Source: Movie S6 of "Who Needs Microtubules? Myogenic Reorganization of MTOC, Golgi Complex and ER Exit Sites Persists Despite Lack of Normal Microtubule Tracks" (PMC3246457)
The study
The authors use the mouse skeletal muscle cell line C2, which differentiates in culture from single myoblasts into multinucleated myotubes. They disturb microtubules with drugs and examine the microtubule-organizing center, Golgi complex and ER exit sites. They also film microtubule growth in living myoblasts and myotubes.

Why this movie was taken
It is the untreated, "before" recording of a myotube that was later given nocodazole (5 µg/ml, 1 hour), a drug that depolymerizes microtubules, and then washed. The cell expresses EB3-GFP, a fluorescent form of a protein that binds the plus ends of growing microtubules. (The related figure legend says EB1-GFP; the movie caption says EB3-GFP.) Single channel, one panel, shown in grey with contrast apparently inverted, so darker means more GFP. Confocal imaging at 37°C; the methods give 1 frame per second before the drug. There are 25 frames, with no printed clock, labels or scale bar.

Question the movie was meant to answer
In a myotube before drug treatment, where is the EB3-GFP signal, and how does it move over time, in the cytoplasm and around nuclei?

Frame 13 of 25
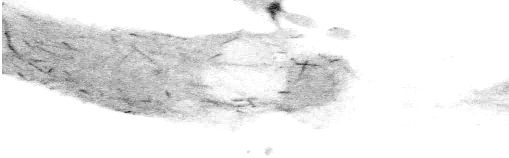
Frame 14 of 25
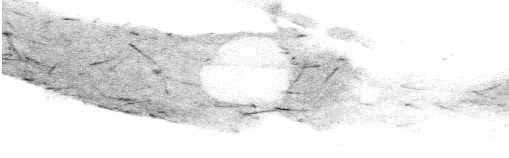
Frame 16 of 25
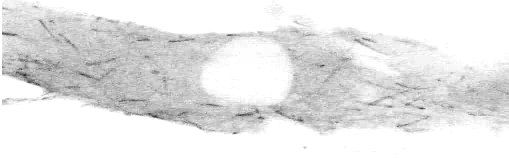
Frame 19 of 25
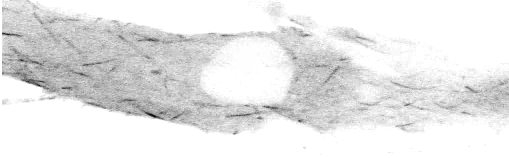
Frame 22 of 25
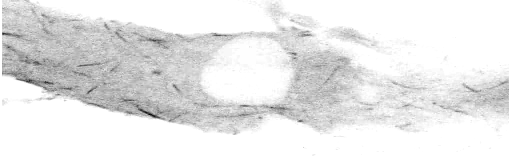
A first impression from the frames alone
Two neighbouring EB3 sites recur on one patch of nuclear envelope, and one extends a streak outward. Seen: two small EB3-GFP signals lie side by side on this margin in frames 14-15. They weaken as the section moves to the nuclear middle, then return in almost the same places in frames 21-25. The lower one stays a compact spot. The upper one lengthens outward in frames 22-25 with its rear at the margin. The notes report the outward streak but not that it starts where EB3 sat about 7 frames earlier. Known: differentiating muscle moves nucleating proteins to the envelope. Inference: this could be a discrete envelope hotspot used repeatedly, rather than uniform nucleation over the nuclear surface. Rival: short streaks lie at similar heights on the nuclear shoulder in frames 7-13, so a microtubule track running over the nucleus could emerge at the same point each time.

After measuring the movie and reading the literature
Fixed spot and one streak at nuclear edge
At the edge of a muscle-cell nucleus, one spot of a microtubule-tip protein stayed nearly put while a neighbouring faint signal moved along the edge and lengthened outward once, so the movie does not show repeated microtubule growth from the same site.

In differentiating muscle, the nuclear surface takes over from the centrosome as the place where microtubules start. The question was whether two neighbouring EB3 signals on one nuclear margin in Movie S6 mark a patch used repeatedly. They do not show that: there is one outward extension, on one nucleus, and no repeat.

Both signals are real and the field hardly drifts. The lower stays nearly fixed, detected in 11 of the 12 frames 14-25. It dims but does not vanish, and is dimmest while focus and nuclear outline change. It is not exceptional: in single frames 1-20% of cytoplasmic boxes are as bright, though only 2 of 133 remain so throughout, and 31 of 134 median-image peaks elsewhere also persist. The upper signal moves along the margin, x=282 to 293 in frames 13-16, holds faintly at 292-293, then extends outward in frames 21-25 at 1.6 px per frame. Its rear is 3-5 px from the earlier signal, in a section that changed meanwhile, so "the same place" is not shown.

A true nucleation event remains possible: the rear held still for four frames, and one event per 25 s is near the paper's average rate. A microtubule running along the rim and turning outward fits too; rim signals in Movie S2 often travel around the nucleus. One plane cannot separate them, and no nucleating protein is labelled.

Other movies do not rescue the hotspot. In Movie S3 a bright rim patch recurs on the middle nucleus, but the two streaks I could follow moved toward the rim. Rim events there are not clustered (96 events, p=0.465), and no peak angular bin is significant in any of five nuclei, although overall unevenness reaches nominal p<0.05 in three. That test counts all rim signal rather than launches, has no positive control and cannot exclude hotspots. My comet tracker failed its check. In S7 a cytoplasmic spot persists and no bright rim spot matches, but the rim contrast difference is modest and alignment approximate.

The source already reports envelope nucleation, an active sector, and cytosolic spots that fire repeatedly, and shows regrowth from partial pericentrin belts. The nearest other paper opened reports fixed sites with periodic growth in muscle fibres. What remains is an ordinary observation and an untested idea. Fast z-stacks with envelope and nucleator markers, long enough for several launches per site, would decide it.

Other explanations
(1) One true nucleation event at the envelope, no reuse (about 30%). For: fixed rear f21-24, front 1.6 px/frame; paper's mean of 5.4 net puncta per 100 s per nucleus makes about one per 25 s ordinary. Against: single plane.
(2) Microtubule crossing over the nucleus and emerging at the shoulder (about 10%). For: shoulder streaks f5-8 and rim-travelling signal in S2. Against: earlier streak is 9-11 px away; no continuity seen.
(3) Reused envelope hotspot (about 5%). For: two rim signals close together and one launch. Against: 1 launch only, lower spot launches nothing in 13 frames, upper signal moves, S3 test negative.
(4) Noise or drift: rejected as the source of the signals (drift at most 0.25 px; lower spot in 11 of 12 frames). Focus change accounts for part of the apparent fading and return.
(5) Centrosomal remnant for the lower spot: possible, untested. A cytoplasmic spot keeps SNR 10-11 in S7 while no matching rim spot does; matching is approximate.

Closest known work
Nearest: PMC6759837 (opened in passages): EB3-GFP in mouse muscle fibres; static Golgi-element MTOCs with periodic microtubule growth, in kymographs. Same: fixed repeat-use sites in muscle. Differs: fibre cortex, not myotube envelope.
PMC3246457 (source, opened in passages and figures): envelope nucleation, an active envelope sector, repeat-firing cytosolic spots, regrowth from partial belts.
PMC5640514 (opened in passages): Nesprin-1alpha/Akap450-dependent nucleation from the myotube envelope; no per-point reuse found in passages read.
PMC7725499 (opened in passages): AKAP6 envelope MTOC, fixed regrowth assays with EB1.
PMC8523159, PMC13338233: search openings only.
Left as new: nothing demonstrated; only the untested idea of point-level reuse on an envelope, for which I found no report in a limited search.

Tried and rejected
My earlier reading of S3 as support for a reused site is withdrawn: a finer montage shows the two streaks I can follow moving toward the rim (frames 136-148 and 194-200), with a focus left behind.
Rim-event clustering, uniform-angle null: S3 middle nucleus, the candidate, 96 events, p=0.465, half-to-half r=-0.06; S3 left 89 events, p=0.235; S3 right 73, p=0.038, r=0.14; S2 left 54, p=0.003, r=0.25; S2 middle only 12, p=0.017, r=0.44. So 3 of 5 nuclei are uneven before multiple-test correction, one after it (S2 left), but no single peak bin is significant in any (p 0.13-0.90). This counts all rim EB3, not launches, and the null ignores nuclear shape; it has no positive control, so it cannot exclude hotspots.
Automated tracker: 0-5 starts per nucleus where about 27 net in 499 s is expected; failed its positive check and discarded.
Fixed-threshold streak lengths missed weak signal in f16-20; replaced by half-maximum extents. Autocorrelation for frame interval not decisive. Which site fires first after washout: not testable in S7, shape and plane changed. Myoblast movies S1, S4, S5 not opened.

